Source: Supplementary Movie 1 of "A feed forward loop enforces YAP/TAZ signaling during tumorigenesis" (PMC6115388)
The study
The authors ask which kinases regulate the transcriptional regulators YAP and TAZ in cancer cells. They test NUAK2 with knockdown, knockout and the NUAK1/2 kinase inhibitor WZ4003. LATS kinases phosphorylate YAP on five serines.

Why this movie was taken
It follows wild-type YAP in living cells before and after WZ4003 is added; a companion movie uses YAP mutated at all five LATS sites (5SA). The cells are human MDA-MB231 breast cancer cells stably expressing Clover-YAP WT (green, reports where YAP is). The far-red DNA dye SiR-DNA was added to mark nuclei, but it is unsure whether that channel is shown. Spinning disc confocal, 40x objective, one image every 10 min for 2 h. An opening title card reads "MDA-MB231 Clover-YAP WT, No treatment"; later parts may have their own cards. Each time point is probably held for many video frames. Scale arrows 25 µm; red clock at top right, probably time of day.

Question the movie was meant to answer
Where is wild-type YAP in the cell before and after the inhibitor is added, and does its distribution change over time?

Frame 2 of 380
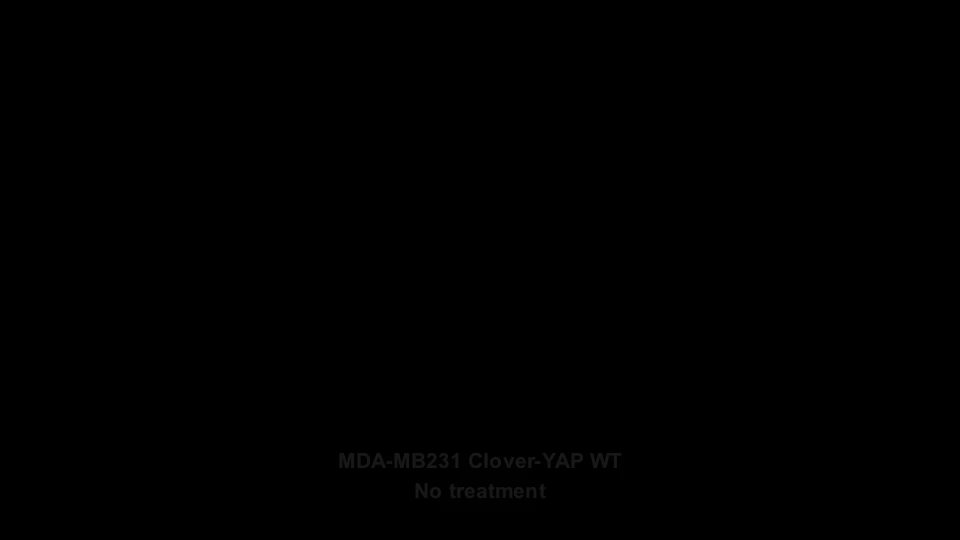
YAP is a transcriptional co-activator that cannot bind DNA itself, so it drives growth genes only when it is in the nucleus and joined to partners such as TEAD factors. In other cells it shuttles continuously between cytoplasm and nucleus. LATS kinases shift that balance by phosphorylating it on five serines: phospho-S127 binds 14-3-3 proteins, which favours cytoplasmic retention, and other sites promote degradation. Actomyosin tension, spreading and low cell density usually restrain LATS and favour nuclear YAP. MDA-MB231 cells are known to lack functional NF2, an upstream activator of LATS, so their Hippo signalling is probably weak at rest but not necessarily absent.

In these cells Clover-YAP reports where the wild-type protein sits. WZ4003 will block NUAK1/2, testing whether NUAK activity helps keep YAP nuclear, perhaps through actomyosin or by opposing LATS. Relocation over minutes to two hours would point to altered import, export or retention more than to new synthesis; the 5SA mutant would test whether the LATS sites are needed.

No cell is visible yet: the frame carries only the fading-in label for untreated wild-type cells. The coming sequence is thus the baseline, and YAP's starting distribution is still unknown.

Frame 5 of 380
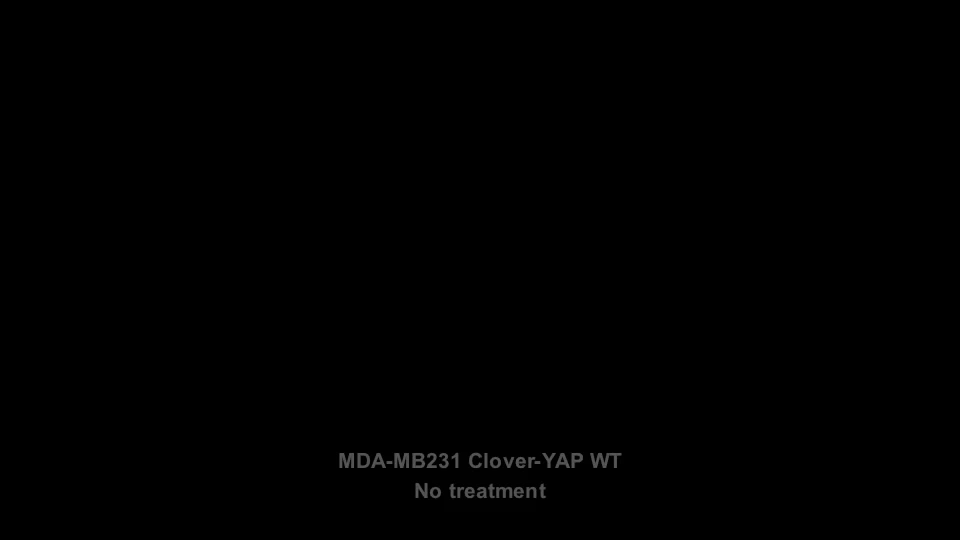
The cells are still out of view, so nothing about YAP can be read yet: only the label for untreated wild-type cells has grown clearer, and no Clover-YAP or nuclear signal has appeared. No biological time has been sampled, and YAP's baseline distribution remains open.

The untreated stretch matters because YAP's position is a steady state, set by the balance of import, export and binding on each side of the nuclear envelope. Individual cells probably differ in that balance according to their spreading and contacts, and may drift without any drug. The useful comparison will therefore be each cell's nuclear signal against its own cytoplasm, before and after NUAK inhibition. A fall in the nucleus matched by a rise in the cytoplasm would indicate relocation, whereas a fall in both would suggest degradation or bleaching.

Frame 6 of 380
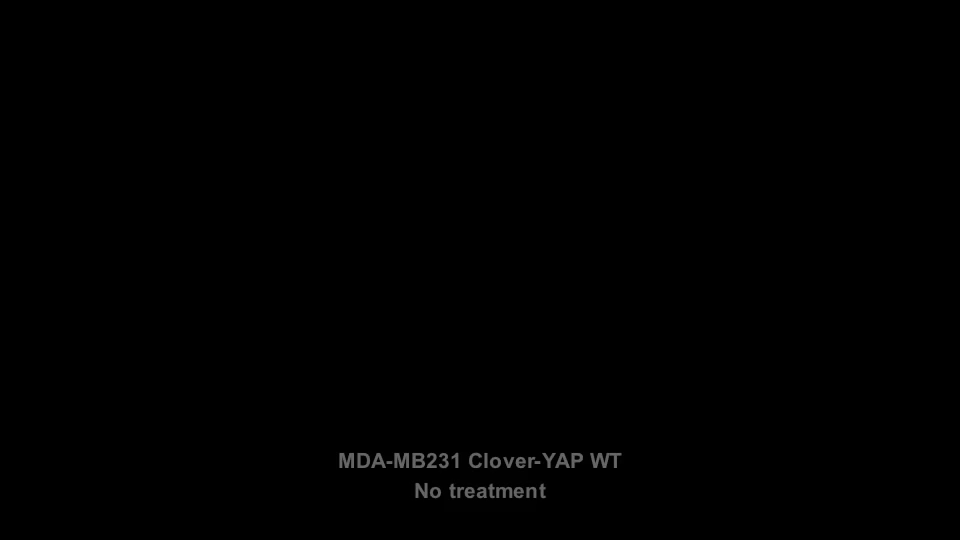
The cells have still not appeared, so YAP's behaviour remains unsampled: only the label for untreated wild-type cells has brightened a little, and neither Clover-YAP nor a nuclear marker is visible. The dark field is part of the title card and says nothing about how much YAP these cells make or where they keep it.

One point bears on reading the baseline when it comes. Clover-YAP is stably expressed on top of the cells' own YAP, so the total pool is probably larger than normal. If LATS or 14-3-3 is limiting, the extra protein could spill into the nucleus, and brighter cells might look more nuclear for that reason alone. Comparing dim with bright cells before the inhibitor is added would help separate this dosage effect from true differences in Hippo signalling.

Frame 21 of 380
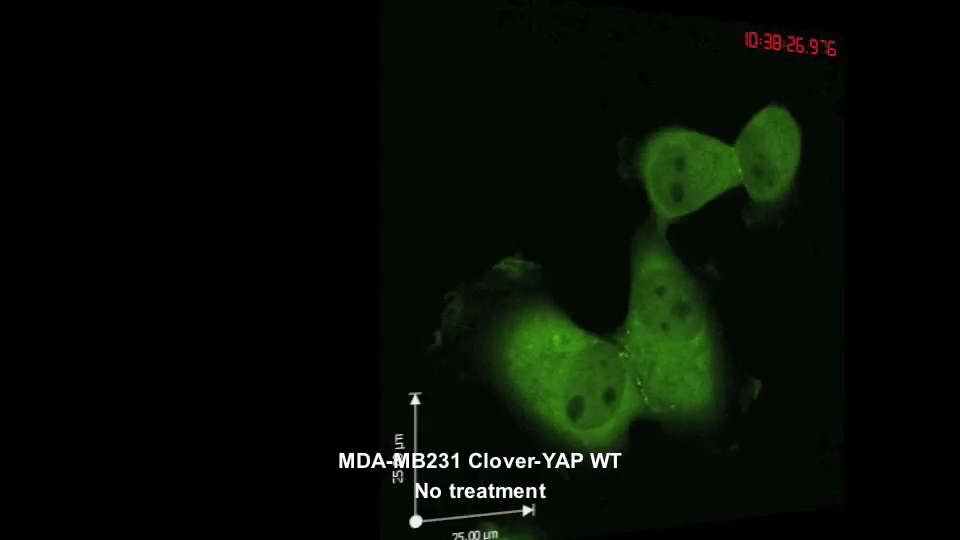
At baseline, these untreated cells hold wild-type YAP on both sides of the nuclear envelope. Four connected cells now appear at a single time point (the clock stays at 10:38:26). In every cell Clover-YAP is somewhat weaker in the nucleus than in the nearby cytoplasm, at roughly 75–90% of its level, and the two lower, brighter cells are not clearly more or less nuclear than the dimmer upper pair. The dark holes inside the nuclei are probably nucleoli, from which YAP is excluded.

Some cytoplasmic retention, by LATS and 14-3-3, may persist despite the loss of NF2, but active export could give the same lean. In the companion movie, untreated cells carrying YAP without the five LATS sites also show a mild nuclear deficit, so LATS need not be the whole reason. That the brightest cells are not the most nuclear weakens my earlier idea that excess Clover-YAP spills into the nucleus. YAP also forms bright dots along the cell–cell contacts. In other cells angiomotins and α-catenin complexes hold YAP at junctions, but these dots could also be vesicles or aggregates.

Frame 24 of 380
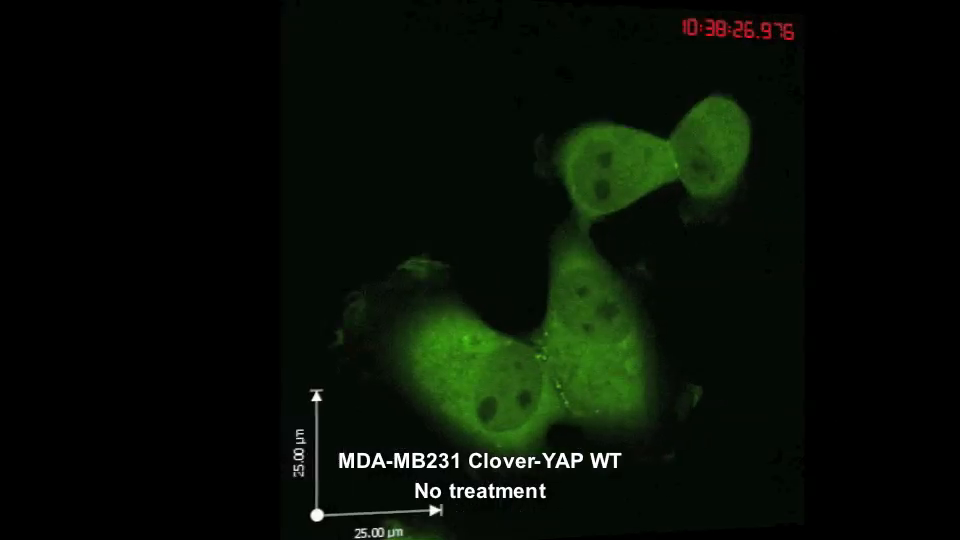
YAP's distribution has not changed, because no biological time has passed: the clock still reads 10:38:26 and the cells' apparent shift and widening come from the title transition, not migration or spreading. Each cell keeps the same nucleoli, the same dots along its contacts and the same balance of Clover-YAP across the nuclear envelope.

The flatter view confirms that the upper pair also hold slightly less YAP in the nucleus than in the cytoplasm. All four cells therefore lean mildly toward the cytoplasm, with a substantial nuclear pool remaining. That fits import roughly offset by export and cytoplasmic anchoring, though one still image cannot show the shuttling itself. It also leaves room for the nuclear signal to move either way once NUAK is inhibited.

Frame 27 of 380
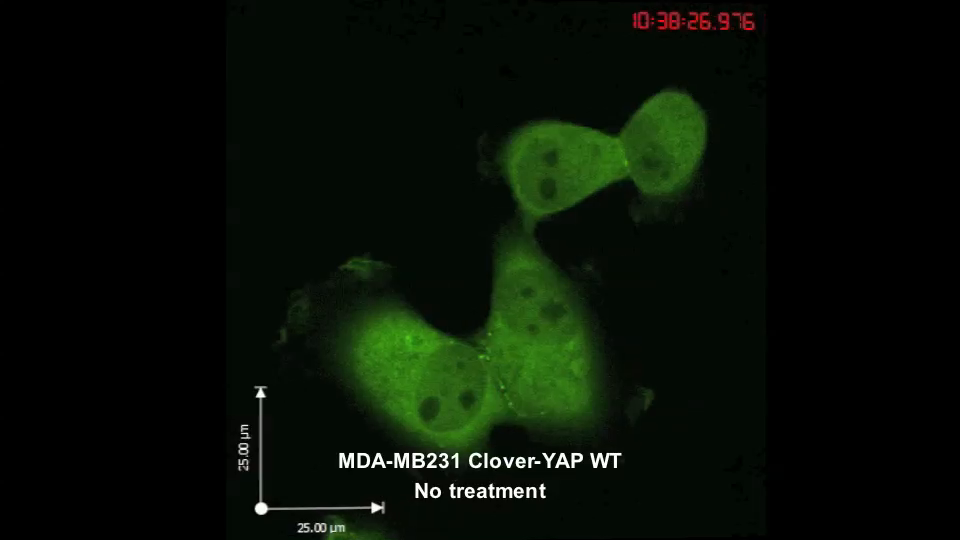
The cells have not changed, because this is still the same moment: the clock stays at 10:38:26 and only the title transition shifts the view. Every cell keeps its mild lean of Clover-YAP toward the cytoplasm, and the dots between the two lower cells sit in the same places. Whether those dots are stable junctional complexes or moving vesicles can be judged only at the next time point.

The settled view does show how uneven the cells' mechanical states probably are. The lower left cell extends a broad, faint ruffled margin, while the upper right cell is compact and rounded. In other cells, spreading favours nuclear YAP, yet here the cell with the broad margin has one of the clearest nuclear deficits. Spreading alone therefore probably does not set YAP's position in this group; contact with neighbours may offset it, though four cells cannot settle that.

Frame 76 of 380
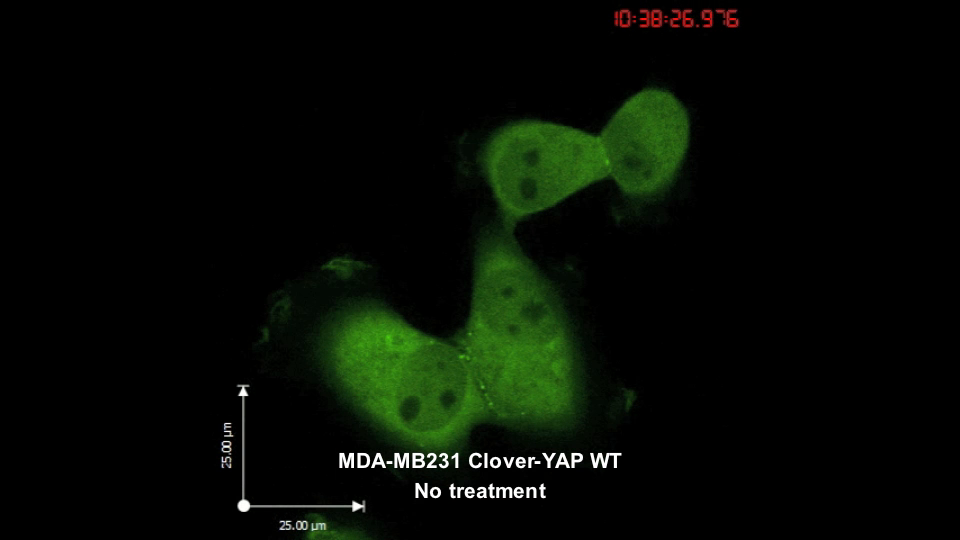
YAP's distribution is unchanged because this is still the single untreated moment: the clock remains at 10:38:26, and the nucleoli, contact dots and mild cytoplasmic lean match in all four cells. The ruffled margins look slightly fainter only because the whole background has darkened, so neither retraction nor loss of YAP should be read from them.

The sharper view does support one point about how the baseline is kept. The nuclear envelope shows as a clean step in Clover-YAP, clearest in the lower left cell, with the nuclear pool roughly even outside the nucleoli. YAP fused to Clover is probably too large to cross nuclear pores quickly by passive diffusion, so this pool likely depends on facilitated import balanced by export and cytoplasmic binding. Its evenness suggests that much of the nuclear YAP is not concentrated in large condensates, though bound and free molecules cannot be separated here.

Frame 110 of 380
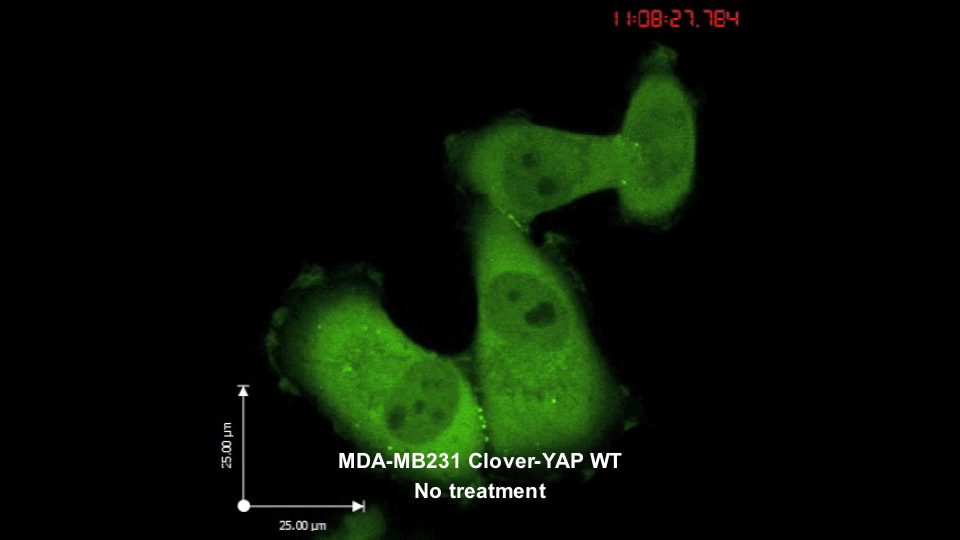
Untreated cells keep YAP mildly cytoplasmic while they move and reshape. Over 30 minutes (the clock now reads 11:08:27), no nucleus clearly gains or loses Clover-YAP relative to its cytoplasm: three nuclei stay at roughly four-fifths of it, and the upper right one stays slightly closer to equal. Nucleoli and cell edges sharpen in the lower right and upper left cells, so their nuclear outlines look crisper mainly through focus.

The upper right cell, earlier compact, elongates and pushes out a ruffled tip, probably through actin assembly, yet its YAP does not become clearly nuclear. Protrusive activity alone therefore does not force YAP inward on this timescale.

The dots between the two lower cells rearrange but remain in a row along their contact at every time point, favouring a junction-associated pool over randomly placed aggregates. A similar row becomes visible where the upper left and lower right cells meet, probably as their contact matures or comes into focus. Scattered cytoplasmic dots change position between time points and may be vesicles.

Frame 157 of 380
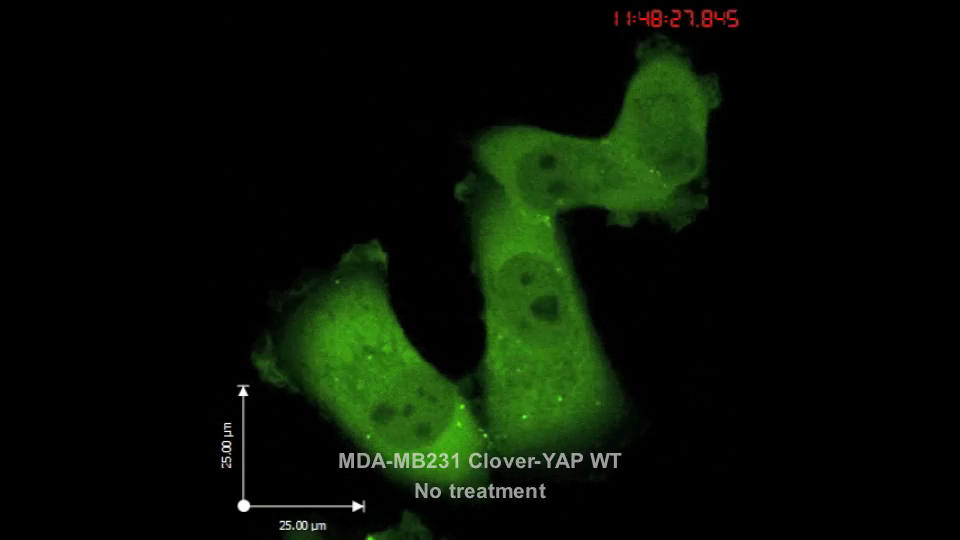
Untreated cells show no shared shift in YAP while they remodel. Over 70 minutes of baseline, with the label now fading at 11:48:27, three nuclei keep a modest Clover-YAP deficit throughout. The upper right nucleus fluctuates on its own: it almost matches its cytoplasm at 11:28, when contact dots from the overlapping neighbour cross it, and falls back to about four-fifths by 11:48. Overlap and focal drift could explain that better than a YAP pulse.

The balance survives considerable mechanical change. The upper left cell pushes ruffles beneath its right-hand neighbour, while its contact with the lower right cell broadens, with a dark pocket between them at 11:28 that has closed by 11:38. At its other end the lower right cell begins to separate: a narrow cleft opens along its contact with the lower left cell by 11:28. In other cells, force on the nucleus can increase YAP import; here any such effect is probably too mild, or is offset by export and cytoplasmic retention.

The dots along contacts are less stable than I suggested: they change in number and spacing, and some lie well inside the lower right cell. This could reflect junctional complexes being remodelled, perhaps with vesicle exchange, but 10-minute sampling cannot trace individual dots.

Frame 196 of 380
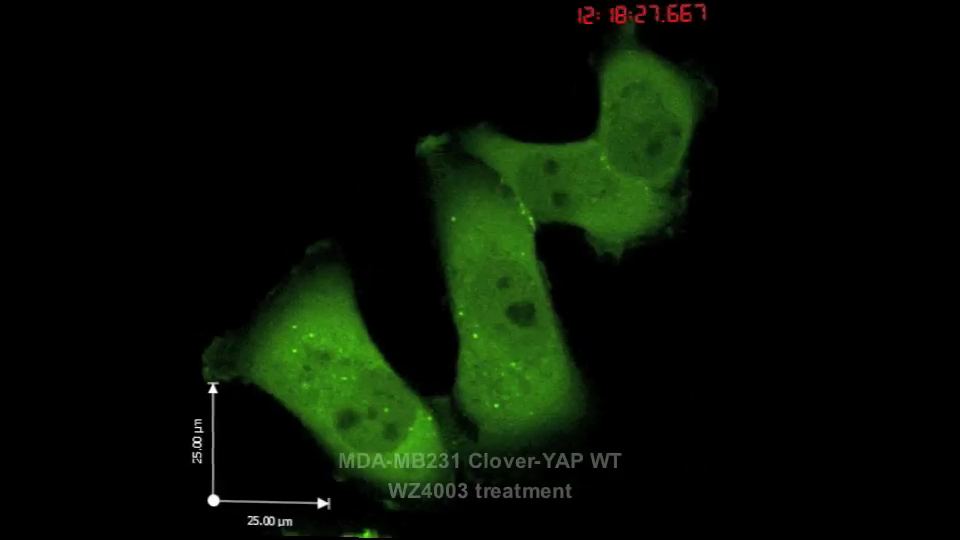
The untreated cells keep YAP mildly cytoplasmic while they rearrange their contacts. The lower right cell pushes a thin leading margin up along its upper left neighbour by 11:58, lengthening that contact, and a curved row of YAP dots follows it. This supports a junction-associated pool there. At its other end the same cell keeps drawing back, so the narrow cleft that had begun to part it from the lower left cell by 11:28 widens through 12:08 into a gap spanned by faint cytoplasm. Actin-driven protrusion and rear contraction probably underlie this polarity. The separation began well before the WZ4003 label, so it should not be credited to the inhibitor.

The label appears over the 12:18 image of these same cells, but a label alone does not show when drug reached them. YAP shows no shared shift: all four nuclei stay at roughly 80–90% of the surrounding Clover-YAP, within the range of the preceding images. Nucleoli and cytoplasmic dots are sharper, so focus probably explains why individual nuclei stand out more or less.

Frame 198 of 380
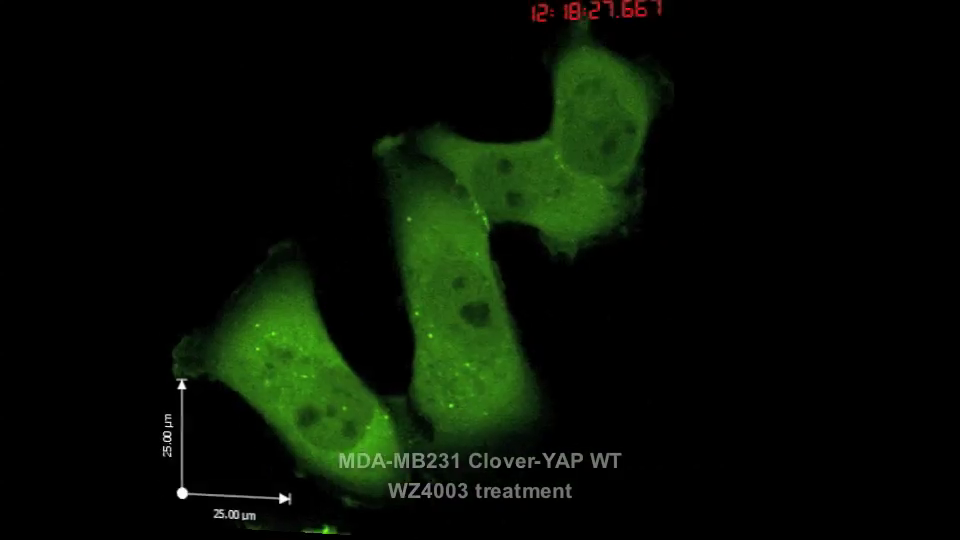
YAP stays where it was, because no biological time has passed: the clock holds at 12:18:27, and each cell keeps the same nucleoli, contact dots and mild cytoplasmic lean while the view tilts away. These cells are leaving under the next section's label, so 12:18 probably still belongs to the untreated recording, and the small nuclear differences there should count as baseline variation.

If so, 100 minutes without drug brought no shared loss or gain of nuclear Clover-YAP, despite protrusion, contact remodelling and the opening gap between the lower cells. Import, export and cytoplasmic retention therefore seem to stay close to balance. If NUAK activity helps set that balance, inhibiting it should shift all four nuclei in one direction, beyond these individual fluctuations. The substantial nuclear pool that remains leaves room for a visible fall.

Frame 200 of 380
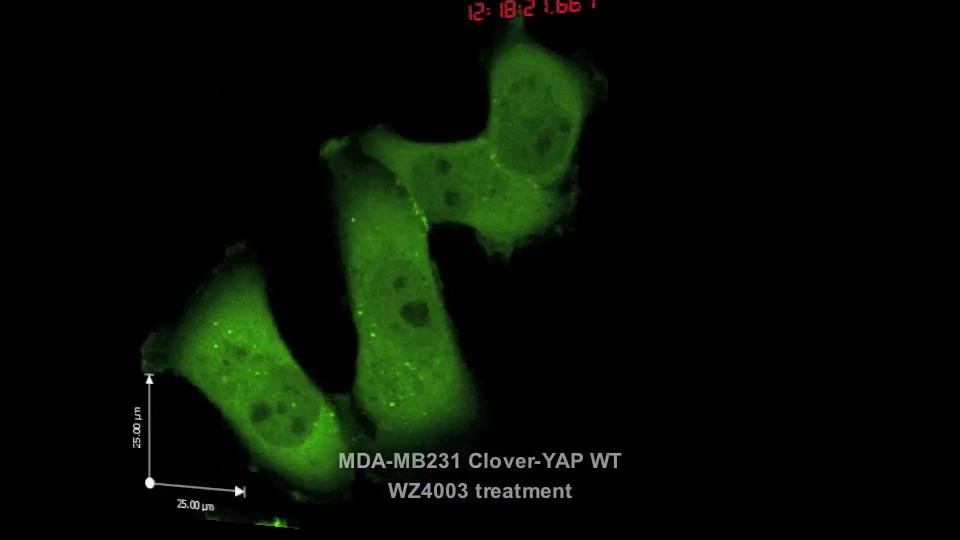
YAP's distribution has not changed, because the clock still holds at 12:18:27 and the cells' apparent shift and narrowing come from the title transition. The lower left nucleus keeps its clear Clover-YAP deficit, the lower right one its fainter step, and the dots hold their places relative to the nucleoli and contacts. The treatment label therefore says nothing yet about how YAP responds to NUAK inhibition.

One detail of this last baseline image is worth carrying forward: a single bright dot lies within the outline of the lower left nucleus, beside the nucleoli. It could be a small nuclear focus of YAP, or a cytoplasmic vesicle just above or below the nucleus, which one optical plane cannot separate. Either way it is a tiny part of the nuclear signal, so the even pool around it remains the better measure of whether the inhibitor shifts import, export or retention.

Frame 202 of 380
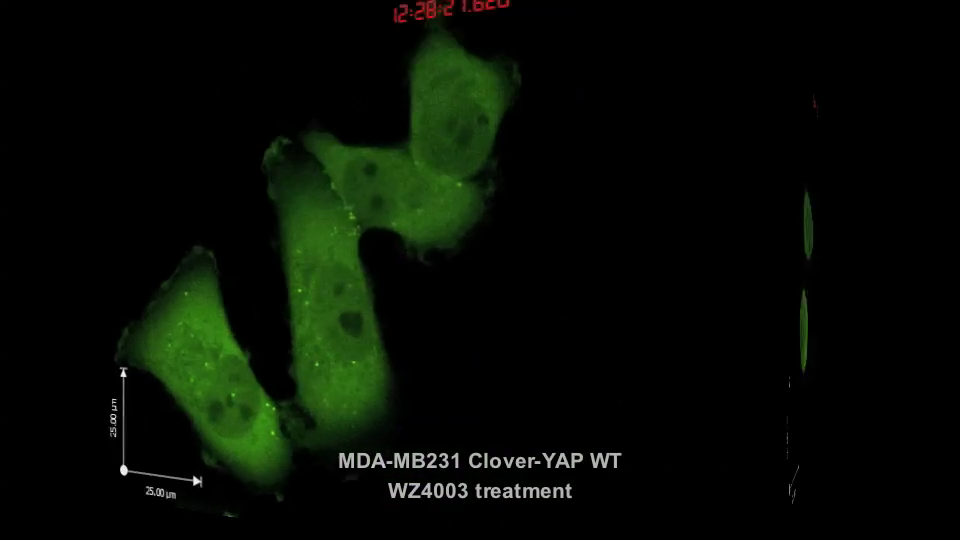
The cells keep YAP mildly cytoplasmic through another 10 minutes, with the clock advancing to 12:28:27 in the departing view. That image probably belongs to the baseline too, because a new view is only now arriving edge-on beneath the WZ4003 label. It extends the likely drug-free record to 110 minutes without a shared shift of Clover-YAP across the four nuclei.

The lower left nucleus now shows a longer outline with an extra lobe away from its main nucleoli, which could be real reshaping or a change in focal plane. A bright dot still lies among its nucleoli, more consistent with a persistent focus than a passing vesicle, although 10-minute sampling cannot prove it is the same dot. In the lower right cell, many cytoplasmic dots at the rear fade from view, while those along its upper contact remain, suggesting that the scattered pool is more mobile or more focus-sensitive.

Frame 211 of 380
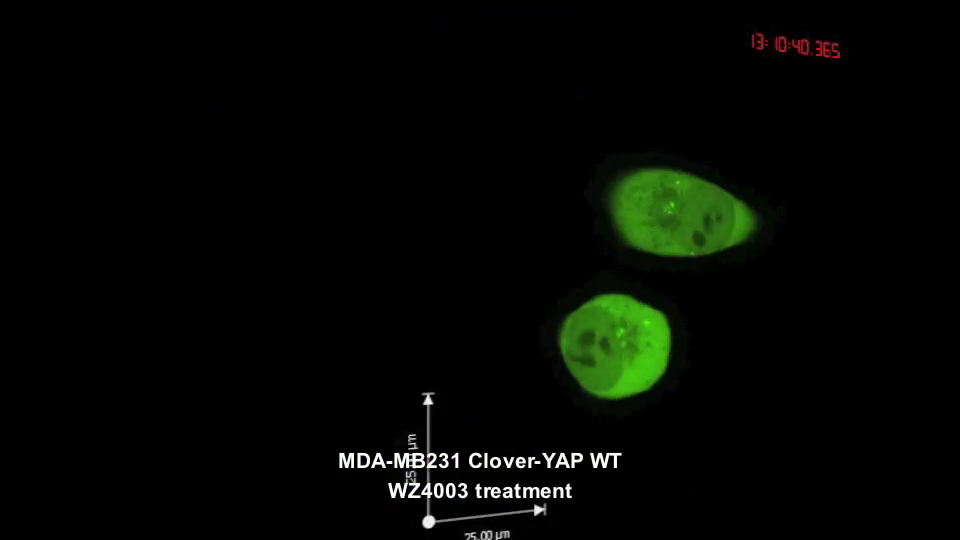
Under the WZ4003 label, two other cells hold wild-type YAP on both sides of the nuclear envelope, with a lean toward the cytoplasm. They are separate and compact rather than joined and spread, and the clock reads 13:10:40, 42 minutes after the last untreated image. This is apparently a new recording, so my planned before-and-after comparison within each cell is not possible here.

Clover-YAP drops sharply at the nuclear envelope, most clearly in the lower, rounder cell. Yet the nuclei still hold about 80% (upper) and 70% (lower) of their cytoplasmic level, at or just below the range of the untreated group, so these cells start close to baseline. Any early drug effect is therefore small so far. The lower cell's slightly deeper step could also come from poor spreading, which can itself activate LATS, or from a rounder, thicker cell shape.

Neither cell shows ruffles. Each has bright dots beside its off-centre nucleus, among small dark spots that are probably organelles excluding YAP, perhaps around the Golgi or centrosome. With drug exposure time unknown, the test is whether these two nuclei now lose more YAP.

